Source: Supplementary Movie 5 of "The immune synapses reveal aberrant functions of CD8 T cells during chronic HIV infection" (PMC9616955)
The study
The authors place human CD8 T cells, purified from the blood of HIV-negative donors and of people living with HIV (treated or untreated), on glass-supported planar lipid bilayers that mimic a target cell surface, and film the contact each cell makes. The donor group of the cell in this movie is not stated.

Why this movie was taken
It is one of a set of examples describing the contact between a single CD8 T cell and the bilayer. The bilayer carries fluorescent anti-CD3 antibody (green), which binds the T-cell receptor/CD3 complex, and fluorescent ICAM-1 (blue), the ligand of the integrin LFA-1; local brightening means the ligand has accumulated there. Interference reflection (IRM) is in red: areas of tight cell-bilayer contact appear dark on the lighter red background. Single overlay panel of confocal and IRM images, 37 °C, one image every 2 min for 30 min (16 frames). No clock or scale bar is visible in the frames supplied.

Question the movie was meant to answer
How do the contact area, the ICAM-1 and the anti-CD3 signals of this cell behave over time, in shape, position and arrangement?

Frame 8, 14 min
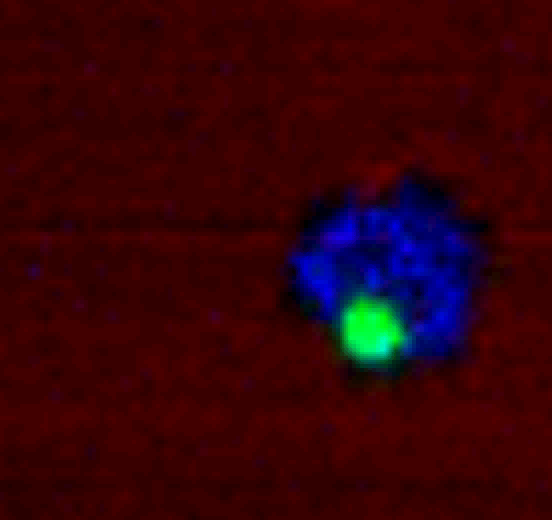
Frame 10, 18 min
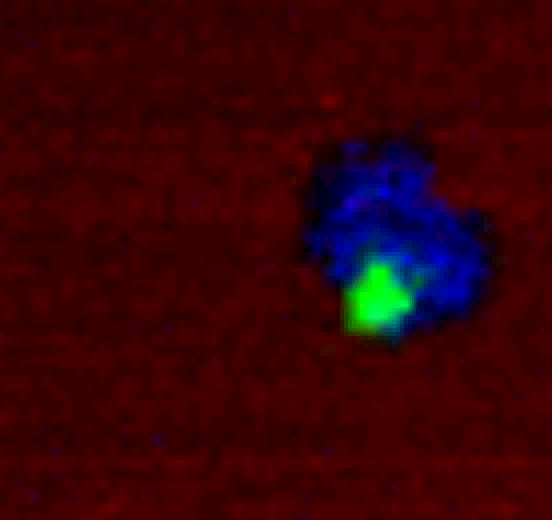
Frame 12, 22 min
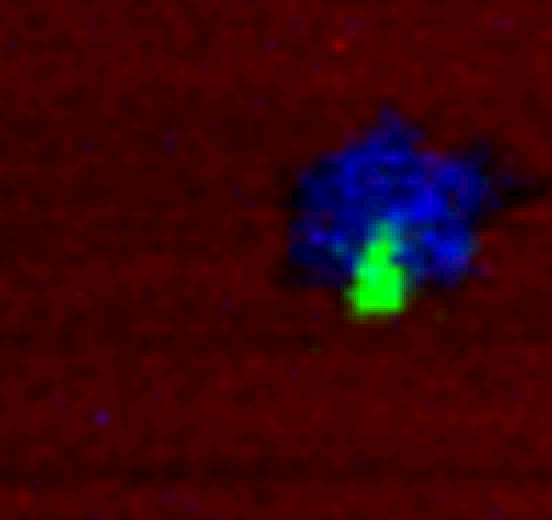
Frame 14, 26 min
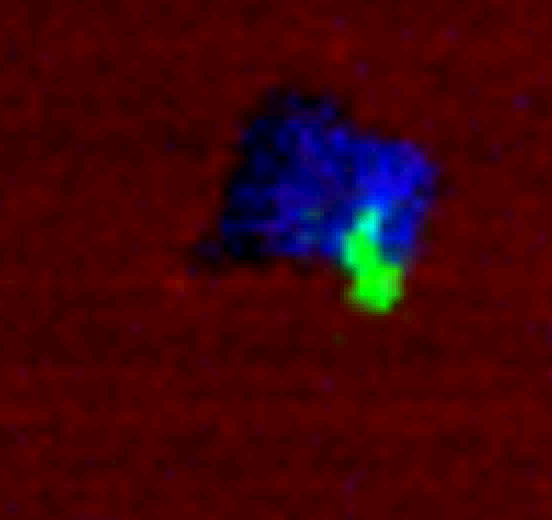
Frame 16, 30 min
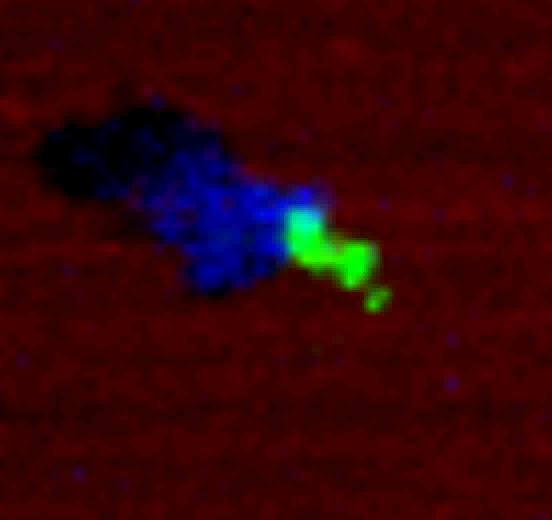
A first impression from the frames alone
The TCR tail stays anchored to the bilayer and seems to come off in successive pieces. The rear end of the cluster hardly moves from 22 to 26 min. The fragment separated at 28 min lies in the area that the cluster's rear occupied, and stays there at 30 min. Between 28 and 30 min the next lobe forward also stays nearly in place, while the front lobe moves off with the cell, leaving a thin bridge. This looks like anchored lobes paying out from the rear, with a second piece about to detach, rather than a single break. TCR-enriched vesicle trails behind kinapses are known; lobe-by-lobe detachment of a mature central cluster is the less explained part. Inference: high-avidity TCR-antibody bonds hold the tail, and pulling or budding beads it, perhaps by membrane pearling or as retraction-fibre (migrasome-like) structures.

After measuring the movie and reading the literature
Departing killer T cell leaves receptor-rich piece behind
In one film, a human CD8 T cell crawling off an artificial target membrane stretches its receptor-rich rear patch into beads: one small piece stays put and a second lags while the front of the patch moves on.

A T cell leaving a stimulating surface must let go of the receptors it gathered there. Here the receptor patch of one human CD8 cell sits at its rear and, from 22 min, is drawn out as the body turns and moves left.

What the film cannot show comes first. There is no membrane dye, no scission marker and no faster or longer imaging, so cause and mechanism are untested. Only one piece separates; the second is still joined at the end, so 'successive pieces' is a forecast.

The rest of the observation largely holds. The rear edge is nearly still from 22 to 26 min, and the piece seen at 28 min lies within the area the patch had covered. At 30 min it has not moved to within one stored pixel. In that interval the second lobe shifts about 0.3 µm and the front lobe about 1.6 µm, leaving a neck. A reflective speck is also still, though it is a weak marker.

Several measurements go against strict anchoring and clean detachment. From 26 to 28 min the rear lobe was pulled forward by roughly 1 µm. The gap behind it is not dark, although blur explains most of the remainder at 30 min. The fragment fades by a quarter, and the patch is saturated. Reflection shows a contact spot under the second lobe, but only weak darkening under the fragment.

A beaded, lagging tail is present in 2 of 2 kinapse cells. In the other one (Movie 13) the rear bead creeps 17 pixels while the cell moves over 60, and it merges again in one frame, so a piece that stays put is seen in 1 of 2. One stationary contact, Movie 1, has no trailing piece. Movies 3 and 7 do not serve as controls: the mask fails without ICAM-1 accumulation, or was not checked.

The source paper displays the tail in Figs 1c and 6c, but the passages read describe only a receptor-rich uropod. The phenomenon is in print: ectosomes 'partly dragged by the kinapse as they are left' on anti-CD3 Fab bilayers (PMC6748831), more receptor-bearing particles behind kinapses (PMC6128830), and rear protrusions that fragment in moving T cells (PMC10205730). What is left is the CD8 cell type and one tracked pull-drop-stall step. I read it as a further case of known receptor shedding from the rear of a moving T cell.

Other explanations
1. Continuous tail with a dim link, later reabsorbed: about 20%. For: green gap never reaches zero; Movie 13's rear bead merges and separates; fragment and film end within 2 min. Against: blur explains most of the residual gap at 30 min; fragment still while the front goes 1.6 µm.
2. Clustered anti-CD3 or bilayer material without cell membrane: about 7%. For: no membrane marker; fragment darkening in reflection is weak. Against: dark spot under the second lobe; thin bright-field tail in Fig. 6c, a different image set.
3. Drift, focus or display artefact: about 3%. Against: speck and fragment still while the front moves. For: speck unreliable before 22 min; saturation shapes lobe outlines.
4. Migrasome or membrane pearling as the specific route: cannot be separated from ectosome or microvillus fragmentation; the fragment is close to blur size.

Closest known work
Nearest: PMC6748831 (opened, passages): human CD4 T cells on anti-CD3 Fab plus ICAM-1; after symmetry breaking ectosomes are 'partly dragged by the kinapse as they are left', giving a UCHT1-Fab trail. Same: ligand type, dragged trail from the central cluster. Differs: CD4; no lobe tracking in the passages read.
PMC10205730 (opened, passages): on pMHC/ICAM-1 bilayers, long protrusions at the rear of migrating T cells are fragmented. Same: rear breaking into pieces. Differs: mouse CD4, microvillus marker.
PMC6128830 (opened, passages): more TCR-positive particles behind kinapses than synapses. Differs: CD4; 20-500 nm.
PMC7614748 (opened, passages): CD8 killer cells shed TCR ectosomes at the synapse, linked to detachment. Differs: cell-cell contacts, no trail in passages read.
PMC3949170 (Choudhuri 2014): not available; known only as cited in PMC6748831.
Migrasome reviews (e.g. PMC11473597): abstracts only.
Left as new: human CD8 kinapse, and one tracked pull-drop-stall step of a micrometre-scale lobe in one cell.

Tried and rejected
Background cross-correlation for drift gave no usable peak (r 0.1-0.23, scattered shifts). The reflective speck jumps between 18 and 22 min, so it was not used earlier. Distance-transform splitting finds a single body before 26 min, so lobe identity cannot be followed earlier. Integrated intensity per lobe rejected because of saturation. Anchoring of the second lobe since 22 min rejected (26-28 min shift). My first claim of three clean controls is withdrawn: only Movie 1 is interpretable. Reading that each lobe has its own contact spot is withdrawn: 1 of 2 pieces.

